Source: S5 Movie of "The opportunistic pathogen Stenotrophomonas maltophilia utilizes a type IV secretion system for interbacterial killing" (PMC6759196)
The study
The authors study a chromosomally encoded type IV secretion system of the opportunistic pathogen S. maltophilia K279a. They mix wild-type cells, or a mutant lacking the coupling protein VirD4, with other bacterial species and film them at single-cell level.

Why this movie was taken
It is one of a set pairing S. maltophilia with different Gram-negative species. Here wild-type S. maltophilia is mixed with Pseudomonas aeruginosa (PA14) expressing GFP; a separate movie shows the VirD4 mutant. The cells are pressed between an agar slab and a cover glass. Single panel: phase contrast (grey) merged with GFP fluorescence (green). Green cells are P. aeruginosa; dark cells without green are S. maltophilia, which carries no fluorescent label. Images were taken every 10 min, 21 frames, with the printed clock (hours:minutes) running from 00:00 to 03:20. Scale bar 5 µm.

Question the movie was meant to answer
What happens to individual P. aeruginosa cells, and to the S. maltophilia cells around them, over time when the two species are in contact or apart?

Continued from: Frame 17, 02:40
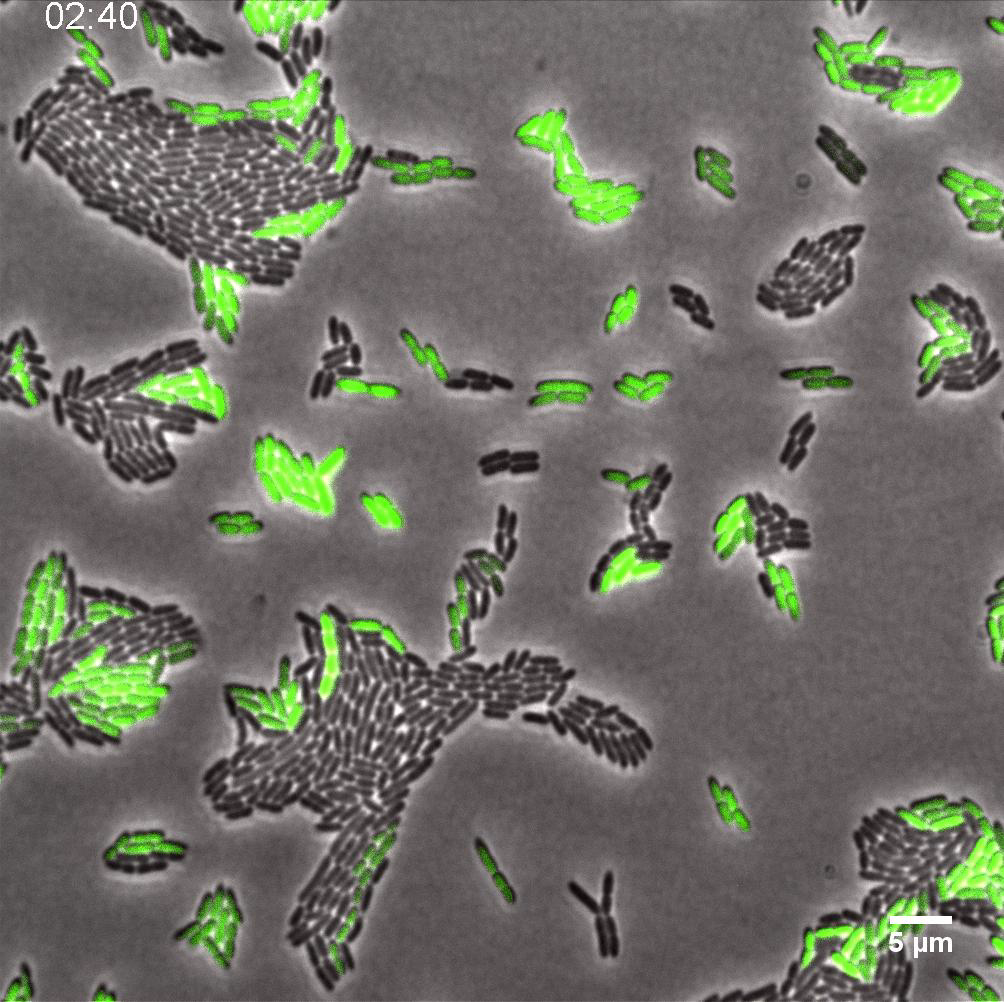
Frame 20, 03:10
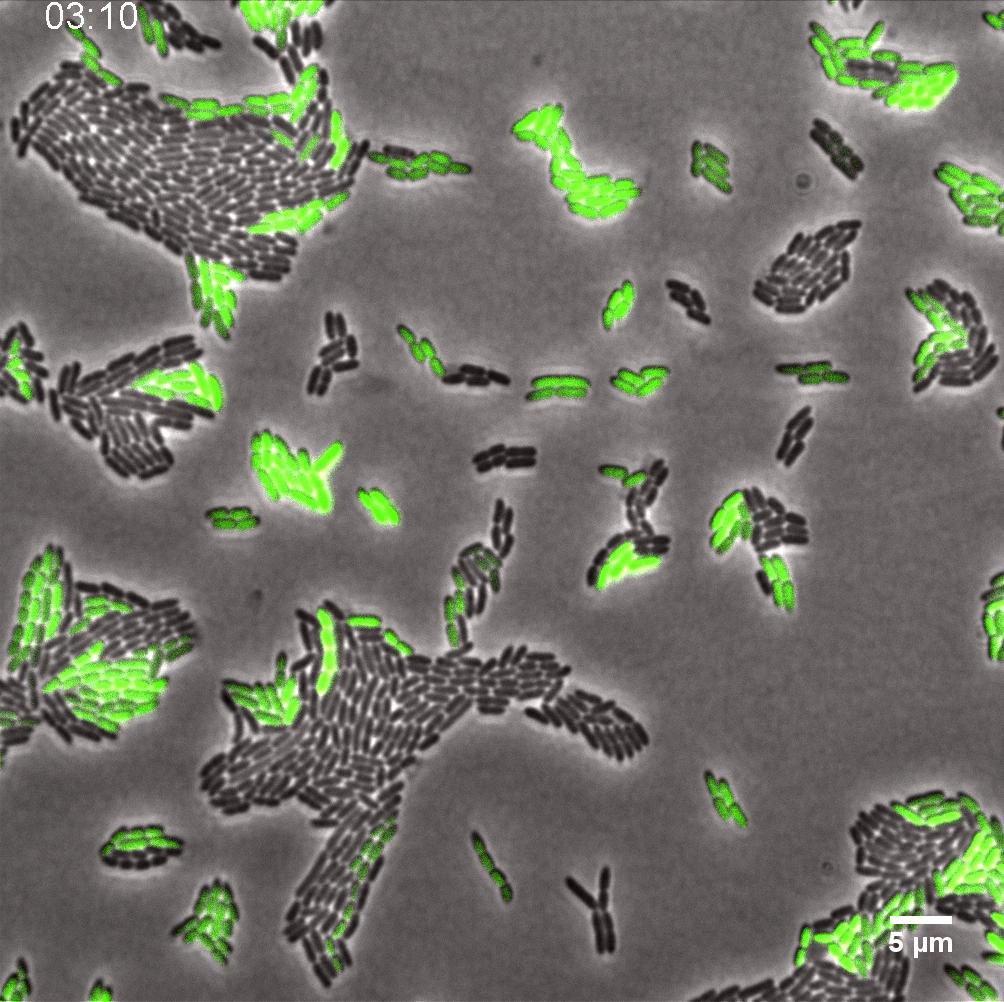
S. maltophilia claims its clearest late victim: the constricted P. aeruginosa pair left beside the small S. maltophilia group. Both GFP-filled halves are present at 02:40 and gone by 02:50, leaving a faint smudge the length of the pair, while the S. maltophilia rods stay dark and intact. The smudge favours lysis over detachment. Neither half rounded first in the frames available, so a visible sphere stage is either brief or not obligatory. Only the near half touched S. maltophilia, so the simultaneous loss of both is informative. GFP still ran through the neck between them at 02:40, so they may have shared an envelope or cytoplasm, and a single injury could empty both. Two rapid separate killings remain possible.

Contact still does not guarantee death. P. aeruginosa meeting the tip of an S. maltophilia chain keep GFP and constrict further, and two along the lower cluster's upper edge draw apart. In the lower-right mixed cluster, a P. aeruginosa against S. maltophilia divides and its daughters buckle inward, with no loss that I can identify. Isolated P. aeruginosa persist, growth remains slow, and I see no S. maltophilia lysis.

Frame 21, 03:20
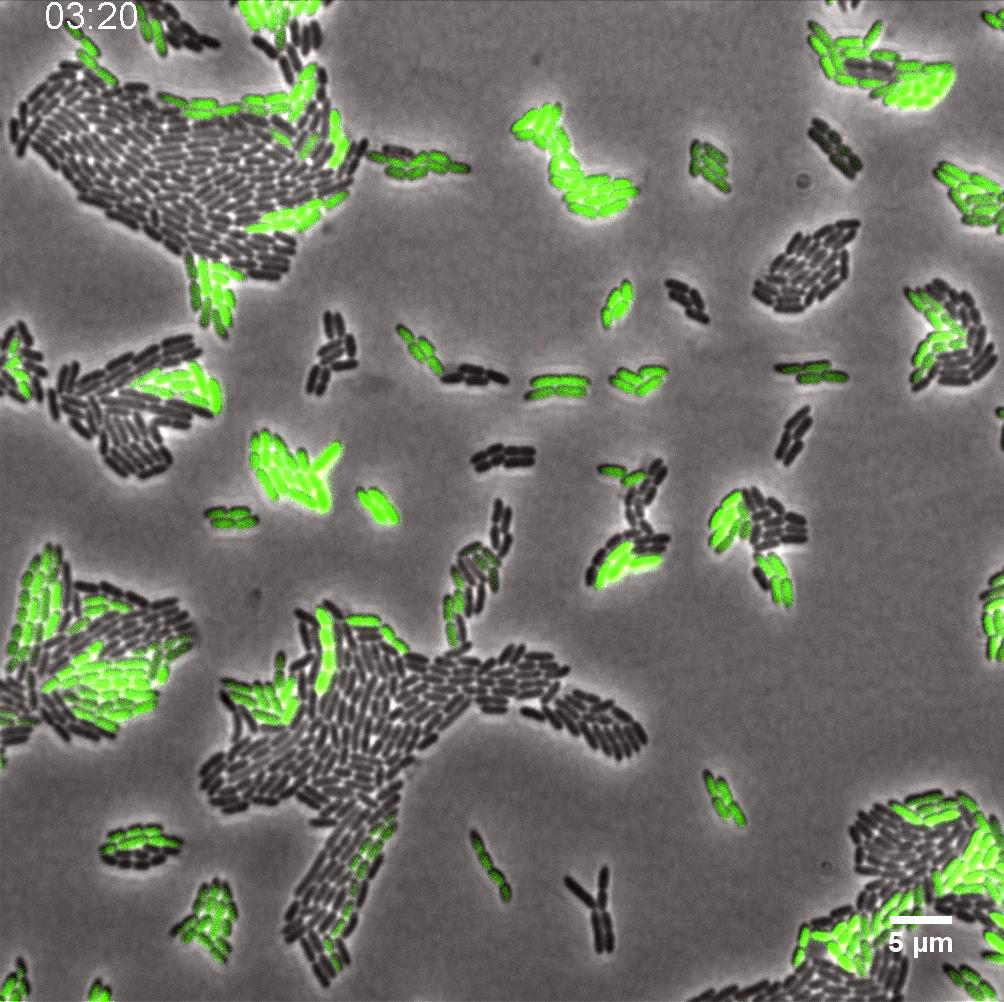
Neither species changes much in this last interval, and I can identify no new P. aeruginosa loss. Ten minutes without a death is expected if killing is infrequent, so it does not show that S. maltophilia has stopped. P. aeruginosa along the large S. maltophilia clusters, and the wedge held between two S. maltophilia arms, keep their GFP and outlines. The P. aeruginosa chain meeting an S. maltophilia tip buckles slightly as its cells slide alongside each other, so this lineage has survived contact for about an hour and a half. At the right edge of the left mixed cluster, one bright P. aeruginosa swings out of its row and now looks short and oval. That may be simple buckling or the start of rounding; it borders dim P. aeruginosa rather than an obvious S. maltophilia rod, and the movie ends before its fate is known.

Across the movie, the losses I could follow were P. aeruginosa touching S. maltophilia, or probably still joined to a touching cell, while isolated groups persisted and S. maltophilia showed no visible lysis. Three victims became spheres before vanishing, which points to the cell wall as one target. That supports one-sided, contact-dependent killing, slow enough for many P. aeruginosa to keep dividing at the front. Linking it to type IV secretion rests on comparison with the VirD4 mutant.

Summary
S. maltophilia and P. aeruginosa grow as packed groups under agar, so division keeps pressing the two species together. S. maltophilia probably injures touching P. aeruginosa by delivering toxins through its type IV secretion system. That mechanism comes from the study's premise and other work, where type IV effectors of the same species kill P. aeruginosa including PA14 (PMC8262851), not from this movie alone. The victims lose cytoplasmic GFP and phase density within one 10-min interval, sometimes leaving a faint remnant, which fits envelope failure and lysis. Three of them first turned from rods into GFP-filled spheres, which suggests that the wall fails before the membrane.

Seven or eight P. aeruginosa were lost by 00:40, including ones enclosed by or wedged among S. maltophilia. I could identify no complete loss from 00:40 to 01:50, but one P. aeruginosa became a sphere by 01:00 and held its GFP for over an hour. Losses resumed by 02:00: one then, one by 02:20, three by 02:30, one by 02:40, and a still-joined pair by 02:50. Many touching P. aeruginosa survived and some divided. Isolated groups of both species kept growing ever more slowly and had nearly stopped by about 02:20.

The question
Some P. aeruginosa touching S. maltophilia die abruptly or after rounding up, while many others survive and even divide. P. aeruginosa kept apart persist and divide. S. maltophilia around the victims stay dense, rod-shaped and growing, without visible lysis.

The movie answers the visible outcome partly to clearly. Comparing 00:00 with 00:20 shows the enclosed P. aeruginosa and the one beside a small S. maltophilia group disappearing; 02:10 with 02:50 shows the late losses while isolated groups remain. Sister pairs at 00:20–00:40 strengthen the case for contact. The kill rate is uncertain because crowded cells could not all be followed. Dependence on type IV secretion is not tested in this movie. In the companion VirD4-mutant movie, P. aeruginosa is more abundant and keeps expanding through extensive contacts; I found one ambiguous disappearance of a cell in a crowd, against about 15 here.

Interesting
1. Three P. aeruginosa become spheres before they vanish, waiting roughly 10 to 80 minutes. Wall attack with slow or rapid final failure would explain this, and the type IV effector TfcB resembles cell-wall hydrolases (PMC11253643). I am fairly sure of the rounding, not of the effector. Test: label peptidoglycan and both membranes in P. aeruginosa, and compare single-effector mutants.

2. P. aeruginosa does not visibly retaliate. In other work, it answers type VI and type IV attacks with its own type VI secretion (PMC11881912). PA14 may not sense this attack, its response may be inactive here, or S. maltophilia may resist it. I am moderately sure no frequent lysis occurs. Test: image fluorescent type VI sheaths and label S. maltophilia with a membrane-damage dye.

3. Both halves of the late P. aeruginosa pair vanish between 02:40 and 02:50, though only one touched S. maltophilia. Unfinished division could let one injury empty both. I have low-to-moderate confidence; two separate kills are possible. Test: use faster imaging, a septum label and GFP photobleaching to measure cytoplasmic exchange.

4. One isolated, already dim P. aeruginosa lineage keeps dividing while becoming almost GFP-negative by 03:20. Reporter loss, low expression or bleaching could explain this, so GFP loss alone should not score death. I am fairly sure of the dimming, not its cause. Test: use a chromosomal constitutive reporter, a second label and a no-excitation control.

